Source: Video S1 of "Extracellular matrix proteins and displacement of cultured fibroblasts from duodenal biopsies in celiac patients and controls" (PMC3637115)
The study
The authors grow primary human fibroblasts from duodenal endoscopic biopsies of celiac disease patients and of non-celiac controls. They compare matrix-related proteins by immunofluorescence in fixed cells, and the shape and movement of living cells by time-lapse.

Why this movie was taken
It is the celiac example; a companion movie (Video S2) shows control fibroblasts. Filming began three days after seeding. It is a single greyscale panel with no fluorescent marker; it looks like phase contrast, though the paper does not name the contrast method. Leica microscope, 10× magnification, one frame every 10 min over 72 h, by the methods. The file has 979 frames but only about 408 distinct ones, so many are repeats, and the exact time span of this file is not certain. No clock or scale bar is visible in the first and last frames. The authors tracked nuclei of selected cells at 12 h intervals and measured cell outlines at 0, 36 and 72 h.

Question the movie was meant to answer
How do fibroblasts from celiac patients change shape and position in culture over about three days, and how far do individual cells travel?

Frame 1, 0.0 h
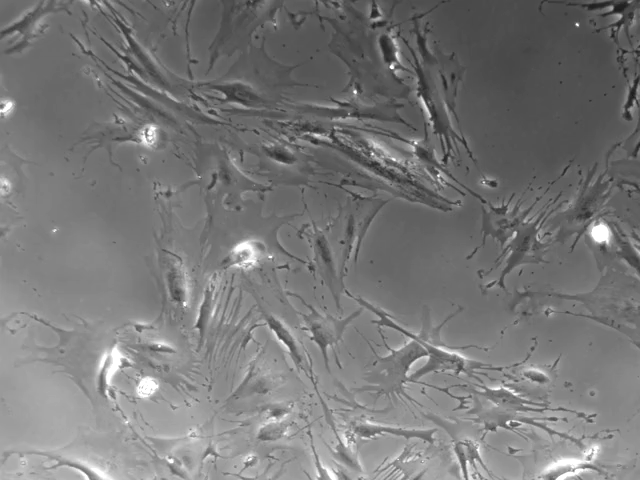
These are primary duodenal fibroblasts from a celiac patient, three days after seeding. In the gut wall such cells build and remodel the matrix beneath the epithelium. On a culture surface, fibroblasts generally crawl by pushing out actin-driven lamellae, gripping through integrin adhesions, pulling with myosin, and releasing the rear. How fast a cell travels depends on the balance between adhesion, contraction and release, and on the matrix it deposits. The movie follows shape and displacement over about three days, for comparison with control cells.

The culture is attached and well spread but not confluent, so the cells still have open substrate to enter. Many have thin, broad lamellae, while others are spindle-shaped and lie side by side in a long aligned bundle, probably guided by contact with neighbours. Several cells end in comb-like rows of parallel strands or branched, beaded processes. These look like retraction fibres, left where adhesions held while the cell edge pulled back, although one frame cannot tell retraction from extension. A few compact cells are strongly phase-bright because they are thick and rounded; they could be dividing, poorly attached or dying, and only their later behaviour can separate these. Migration itself cannot yet be judged.

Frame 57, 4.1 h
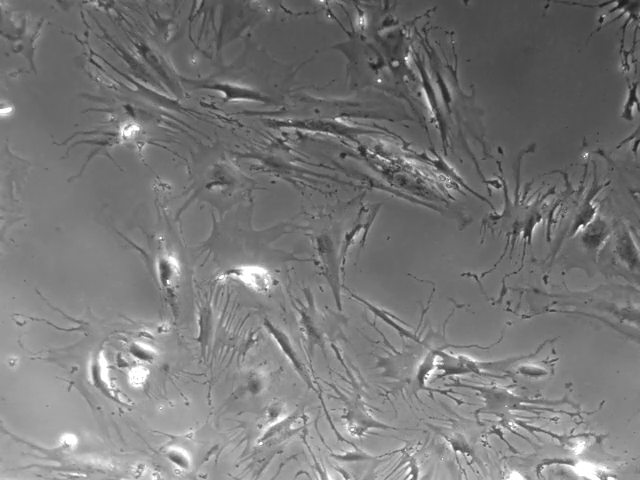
The fibroblasts are pulling in and reshaping their edges faster than their bodies travel, and most remain within about a cell length of where they began. In the cluster beside the open area, lamellae withdraw between fixed points, leaving a fringe of branched strands around narrowed cell bodies. This supports the earlier retraction-fibre reading there: myosin probably pulls the edge inward while adhesions hold at the tips. The upright spindle cell also narrows and trails fine strands, and smooth, concave gaps open along the neighbouring broad lamella, as expected of an edge under tension between anchors. Retraction is not universal, since a thin lamella now spreads from the end of the aligned bundle.

The bright, round cell next to the cluster flattens within about 1 h, which argues against death. Respreading this fast suits the end of mitosis, but only one flat body is clear in its place and crowded neighbours prevent identifying daughters. Other bright cells stay thick, so their state remains unresolved.

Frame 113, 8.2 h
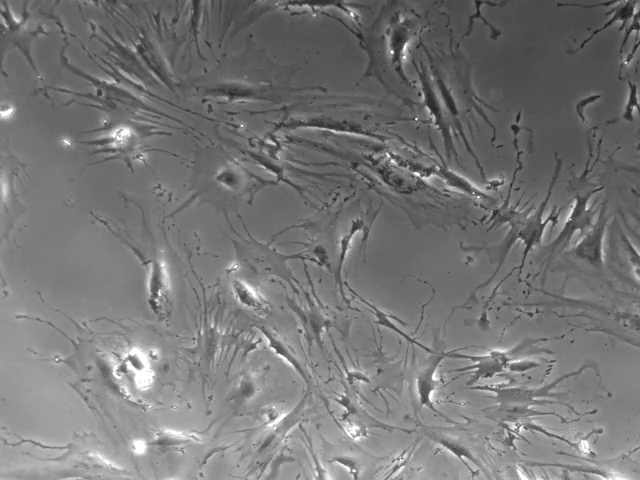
The fibroblasts keep remodelling their edges while most bodies make little headway. The upright spindle cell shortens its tail and shifts only a fraction of its length, as expected if the rear adhesions let go and contraction draws the cell up. Above the comb-edged cell, the broad lamella thins into narrow arms separated by wide concave gaps. The comb's parallel strands persist throughout, so those anchors last for hours, probably resisting net travel. Protrusion continues elsewhere: the thin sheet at the end of the aligned bundle widens along its lower flank.

Thickness proves reversible in some bright cells. The arched cell above the comb becomes a compact oval within about 1.5 h and loses much of its brightness, probably by releasing one end. In the circular cluster, the crescent-shaped flank loses its bright rim late in the interval, but the central bodies stay bright and their fate is unresolved. Near the lower edge, a bright round body drifts through several of its own diameters until about 6 h, then stops without having spread. This suggests a loosely attached cell carried passively rather than one that crawls.

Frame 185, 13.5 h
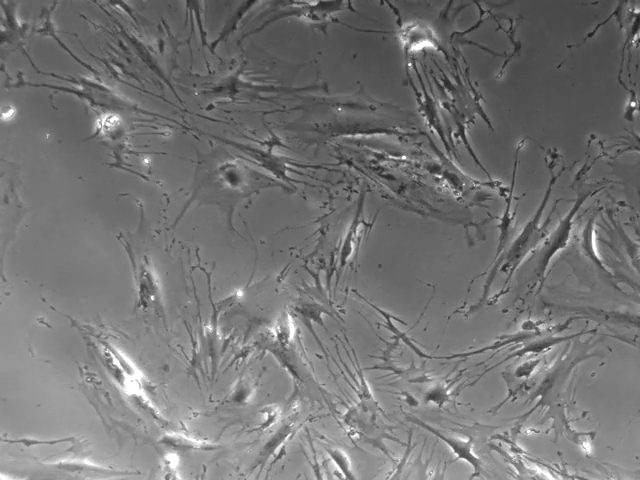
The fibroblasts still pull and re-anchor more than they travel, and one in the aligned bundle divides. A flat, elongated cell there rounds at about 8.7 h, stays intensely bright for roughly 40 min, then gives way by 10 h to two dark bodies lying end to end. Loss of adhesion at mitotic entry and renewed spreading after cytokinesis fit this speed.

One cell also moves its whole body. The compact oval above the comb shifts by about a body length toward the neighbouring spindle cell, mostly after 10 h, and stops against its upper end. Release of an old attachment probably let contraction draw it forward.

In the circular cluster, bright material elongates from about 10 h into a slender spindle that still carries a bright knob; overlap hides whether this is one cell or two.

Contraction dominates elsewhere. Near the upper edge, a broad cell loses its side lamella and gathers into a thick, phase-bright body above a fan of parallel strands. The concave cell beside the open area shrinks to a spiky, compact form by about 10 h, probably as anchors give way. On the far side of that area, the comb-edged cells draw out into parallel spindles, suggesting that tension and contact between neighbours align them.

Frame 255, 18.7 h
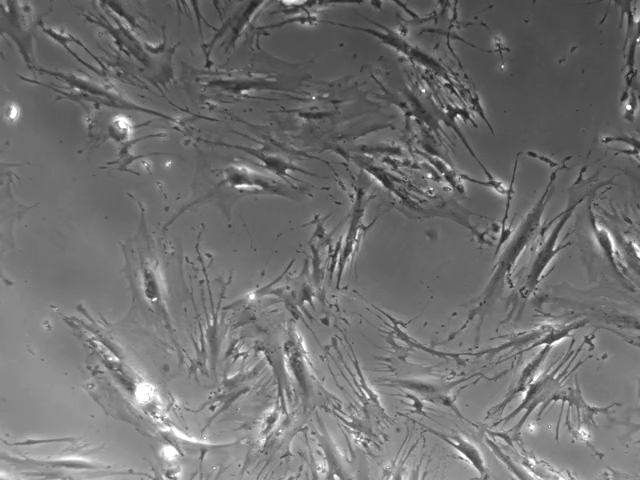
The fibroblasts switch between contracted and spread states, and one divides at the end of the aligned bundle, next to the comb-edged group. A narrow, flat cell draws in within about 15 min at 16 h and becomes an intensely bright sphere held by a few thin strands. By about 16.5 h the sphere lengthens and pinches into two lobes, and by 17.4 h two flat daughters lie end to end. The strands probably keep the cell anchored while its cortex stiffens, as in other adherent cells in mitosis (PMC7614879).

The thick cell above the fan of strands lengthens from about 14 h and by 18.7 h lies above them as a flat spindle, so its earlier contraction was reversible. Near the lower open area, another cell does the reverse, drawing its lamella into a branched retraction fringe from about 15 h.

At lower left, the bright knob on the spindle becomes a clear sphere by about 17 h while the spindle stays drawn out and flat on both sides of it. These are probably two overlapping cells; division, poor attachment or death of the rounded one all remain possible.

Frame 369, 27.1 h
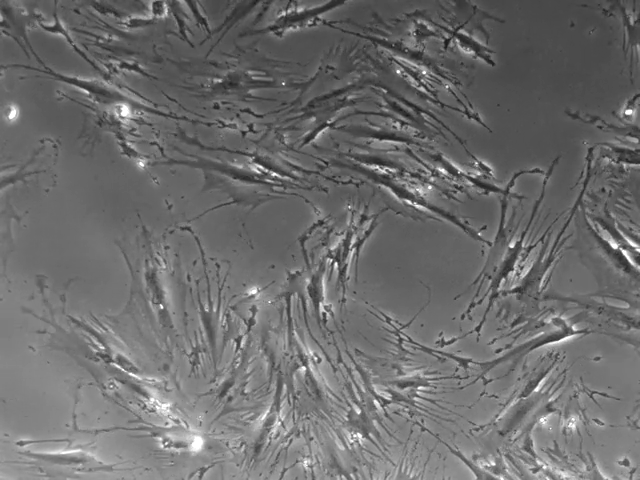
The fibroblasts become more aligned while travelling little. In the upper sheet, cells that overlapped broad lamellae at 18.7 h draw into narrow, curved, parallel spindles, most clearly from about 23 h. Contact guidance and shared tension probably spread this order; aligned matrix could contribute but is not visible. The thin sheet at the end of the aligned bundle withdraws over the same period, leaving a narrow process at the open area's edge, so that earlier protrusion was not lasting progress.

At the upper edge a cell rounds at about 22.2 h, shows two bright bodies by 22.7 h, and the nearer one flattens within the next hour. This is probably another division, although the second body leaves the field.

The upright spindle beside the open area thickens by about 23 h above short, parallel strands, as if contracting against held adhesions. The neighbouring comb keeps its body in place while its longest strand bends, suggesting persistent anchorage with a mobile tip.

The lower-left sphere stays bright until about 25.7 h, too long for ordinary mitosis, then dims to a granular patch. Death or poor attachment is more likely, although delayed respreading remains possible.

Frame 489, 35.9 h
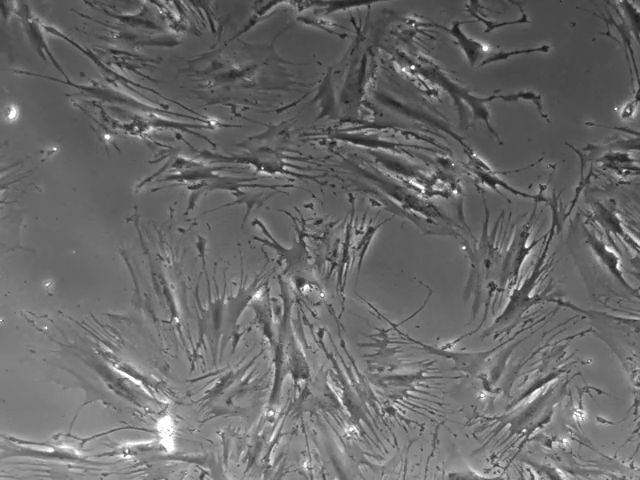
The fibroblasts now protrude more, and the alignment in the upper sheet partly breaks up. From about 30 h a cell there spreads broadly and by 35.9 h lies upright across its curved neighbours, so contact guidance can be overridden. At the sheet's outer edge, another cell sends branched arms into open substrate from about 31.5 h.

The comb-edged cell spreads a lamella sideways to the bright spot beside it from about 30 h while its strands stay anchored: protrusion and retention coexist in one cell. Its neighbour stretches a long process by 31.5 h, then is drawn into a compact, forked form by 34.5 h, probably because an adhesion released.

Brief, intense rounding at the upper edge from about 29.3 to 30.3 h and in the upper corner from about 33.9 to 34.6 h suggests mitosis, but both cells lie at the field's edge and no daughter pair can be followed.

At lower left, the granular patch becomes a bright, round body again by about 27.7 h and later comes to rest against a second bright body, forming one clump. Since it recovers its roundness but never flattens, a dying or loosely attached cell remains more likely than a dividing one.

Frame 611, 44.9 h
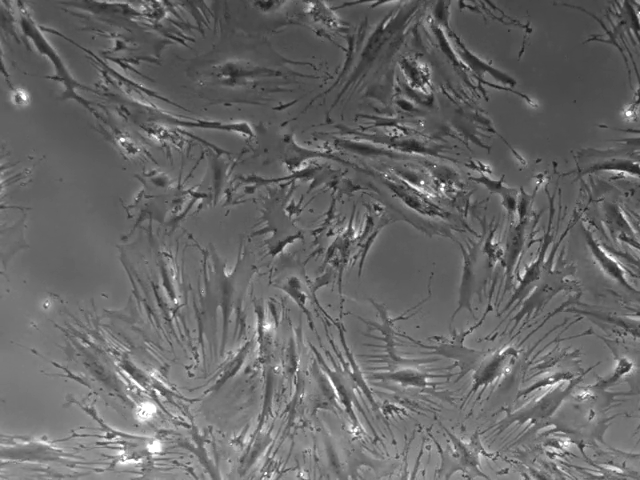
The fibroblasts go through a burst of division, with at least six between about 36 and 45 h. The forked cell beside the comb rounds at about 36.4 h, furrows at 36.7 h and yields two daughters by 37.1 h. The upper daughter spreads into a broad star by 40.4 h; the lower stays more compact. During rounding, one old arm remains spread on a thin strand and the upper daughter rejoins it, so retained adhesions probably guide respreading, as shown in other cultured cells (PMC7614879).

Other cells divide in the arched bundle (about 37.5 h), in the band below the upper sheet (38.6 and 41 h), at the upper edge (40 h), and above the circular gap (44 h). Each mother is round for less than about an hour. The upper-edge pair lies side by side, and by 44.9 h the daughter nearer the open area has extended into it.

These divisions help break the horizontal band into short, crossing processes. The upright cell in the upper sheet retracts its broad foot, leaving fine strands.

At lower left, the bright clump separates into two bodies, but neither respreads, which further favours dying or loosely attached cells.

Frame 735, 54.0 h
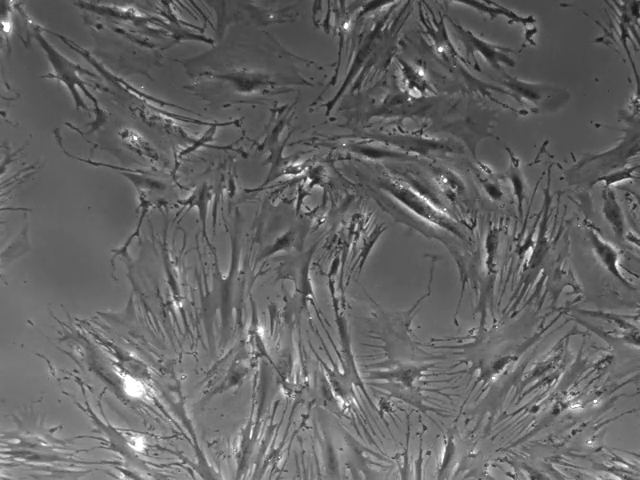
Some fibroblasts are spreading again around bodies that stay put, while one migrates into free space. In the central band, a compact, dark cell lengthens by 46.5 h, flattens, and from 49.5 h holds a broad, thin lamella around a nucleus that has hardly moved. Actin-driven protrusion has probably outweighed contraction as new adhesions formed. The cell just below does the opposite: its broad body narrows to a slender column above long anchored strands by about 49.5 h, freeing space beside its spreading neighbour. Local exchange of substrate is plausible, though which cell moved first is unclear.

At the upper open area, the daughter of the upper-edge division leaves its sister's side. Its body advances by about two rounded-cell diameters over the interval, and a smooth, fan-shaped lamella replaces its thin tip from about 48.5 h and is kept to 54 h. A lasting leading edge pointing along the path fits polarised crawling. Another sheet with a scalloped edge spreads beneath the granular cell over the same hours, while that cell compacts.

The comb's strands remain anchored, and the lower-left bright bodies still do not respread, further favouring dying or loosely attached cells.

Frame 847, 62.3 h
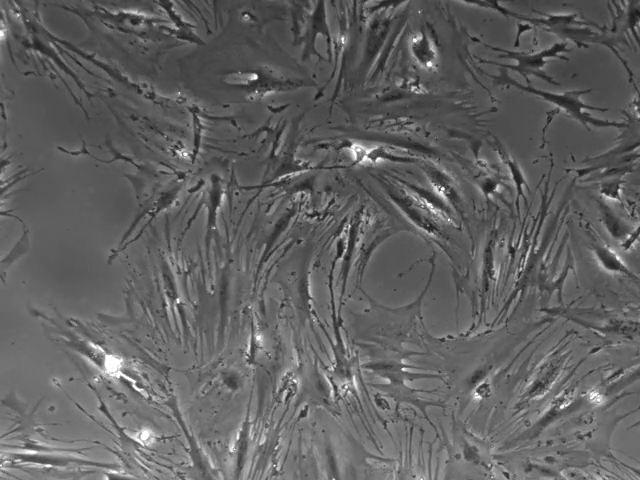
The daughter cell that entered the upper open area keeps migrating. Its body advances by part of a cell length, and by 62.3 h its tip nears the cells on the far side. The fan gives way to narrow, branched arms by about 59 h, so protrusion probably seeded new adhesions before contraction drew the body forward. Its neighbour also moves in as a branched cell, making the gap less open. Free space probably permits this travel.

Elsewhere, cells mainly reorganise in place. The broadly spread central cell briefly compacts near 56.8 h, then elongates among long, curved strands, so its broad spread did not last. The circular gap loses roughly a third of its open area as the sheet below advances and a thin process from that side spans it.

A spindle in the arched bundle divides: it rounds at about 61.4 h, lengthens along the bundle at 62.0 h, and by 62.3 h has split into two bright parts. Brief rounding at the upper edge near 55 h may be another mitosis, cut off by the field. The lower-left bright bodies shift but still do not respread.

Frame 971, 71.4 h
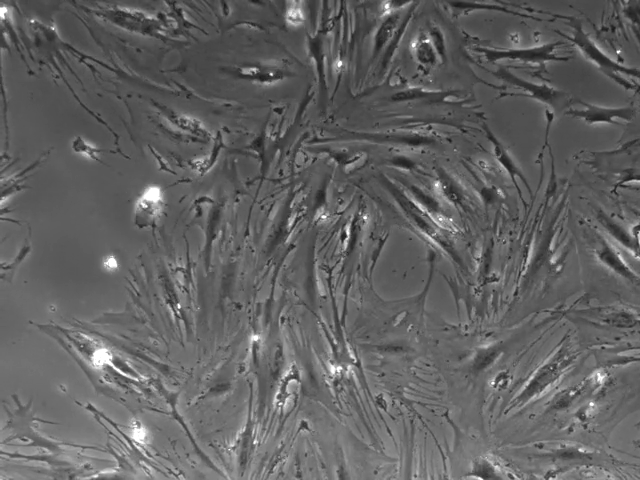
Two fibroblasts beside open substrate round up and divide. The migrating cell in the upper open area draws in its long body at about 67.0 h, lengthens at 67.4 h, and by 67.9 h leaves two touching daughters that spread apart. This cell can be followed from its own birth near 41 h, so it completed a cycle in about 26 h while travelling roughly six rounded-cell diameters.

Beside the large open area, another cell keeps a long arm and smooth, concave edges, as expected of tension between anchors, until about 70.7 h. It then rounds by 71.0 h and shows two bright lobes at 71.3 h, probably daughters separating; by 71.4 h a granular, spreading lobe lies next to the bright part. A strand that linked it to a branched arm parts, and the arm gathers into a small, isolated body. A cell at the upper edge rounds and splits at the same time.

In the arched bundle the split cell flattens into two dark daughters by 62.6 h. A bright sphere enters the large gap at about 67 h and crosses it, too compact and quick for crawling, so it is probably loosely attached. Sheets further narrow the circular gap. The lower-left bright bodies still do not respread.

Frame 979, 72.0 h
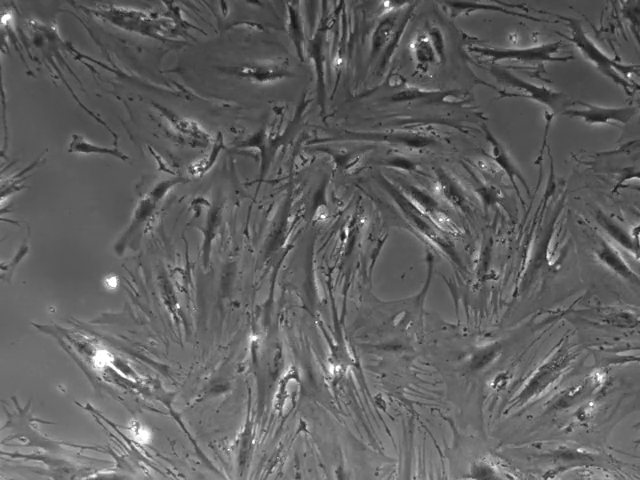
The cell that rounded beside the large open area completes division, and its daughters respread. Within about 20 min the bright, lobed mass flattens into two dark, touching bodies; by 71.8 h these lie end to end, and by 72.0 h they extend in opposite directions, one toward the granular neighbour, the other along the open area. Renewed adhesion and protrusion probably pull the daughters apart, as in other adherent cells after cytokinesis. They lengthen roughly along the line of the mother's former long arm, which fits guidance by adhesions or strands that survived mitosis, although no such link can be resolved. Separated chromosomes are not visible in this unlabelled view, but two flattening bodies argue strongly against blebbing death.

At the upper edge, the other dividing cell respreads too, leaving one dark spindle in view; its sister lies at or beyond the field's edge. The small isolated body re-extends into a two-footed bar, so its contraction was reversible. The free sphere drifts without spreading, and the lower-left bright bodies stay rounded. Most other cells hold position over this short interval.

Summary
These duodenal fibroblasts work as a tug-of-war: actin-driven lamellae spread, adhesions hold, and contraction, presumably by myosin, pulls edges in or draws the body forward. At 0 h the attached, subconfluent cells mix broad lamellae with spindles. By 13.5 h many edges have retracted between held points, leaving branched or comb-like strands. The upper sheet aligns by 27 h, then partly loses that order by 35.9 h as cells spread across neighbours. Division runs through the whole period: two bodies can be seen after rounding at about 9, 16, 36, 37.5, 38.6, 40, 41, 44, 61.4, 67 and 71 h, with a burst between 36 and 45 h, and other rounded cells at the field's edge probably divide too. Each mother is usually round for less than about an hour. One daughter born near 41 h migrates into the upper open area and itself divides at 67 h. Contraction is often reversible. By 72.0 h cells cover more substrate, the circular gap is much smaller, and the lower-left bright bodies remain rounded, with their fate unresolved.

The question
This movie answers the question partly. Cells switch repeatedly between broad, spindle, branched and compact forms, and many later lie beside neighbours in overlapping or aligned sheets (0, 35.9 and 72.0 h). Most bodies that can be followed stay within roughly a cell length, with the comb-edged group and arched bundle holding their regions throughout. A few travel farther into open space; the clearest covers about six rounded-cell diameters between its birth near 41 h and its division at 67 h. Distances in micrometres cannot be given: there is no scale bar, the time span is uncertain, and overlap breaks many tracks. Divisions also replace one tracked nucleus with two and change cell shape abruptly, which matters for tracking at 12 h intervals. Control fibroblasts in Video S2 also round, divide and respread, so division itself is not a celiac feature; one field of each, at different density, cannot show a difference in rate, shape or travel.

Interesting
1. Comb-like strands persist for many hours while their cells spread or contract. They could mark stable adhesions, perhaps tied to deposited matrix, that restrain travel. Persistence in the comb-edged cell is fairly certain; the mechanism is not. Imaging paxillin or tensin with fibronectin, then blocking integrin, would test this.

2. The circular gap keeps smooth, concave edges while its open area falls to less than half between 54.0 and 72.0 h. Contractile actin arcs between anchors may shape it while lamellae close it. Narrowing is clear; shared tension is a guess. Live actin imaging, laser cutting of an arc and low-dose blebbistatin would separate contraction from protrusion.

3. Dividing cells keep thin strands, and sometimes a spread arm, on the substrate while the body is round; at 36–38 h a daughter rejoins such an arm. In other cultured cells retraction fibres carry a memory of the mother's shape and guide respreading (PMC7614879). Retained arms are visible here; guidance is a guess. A histone reporter with membrane and adhesion labels, and laser cutting of strands before cytokinesis, would test it.

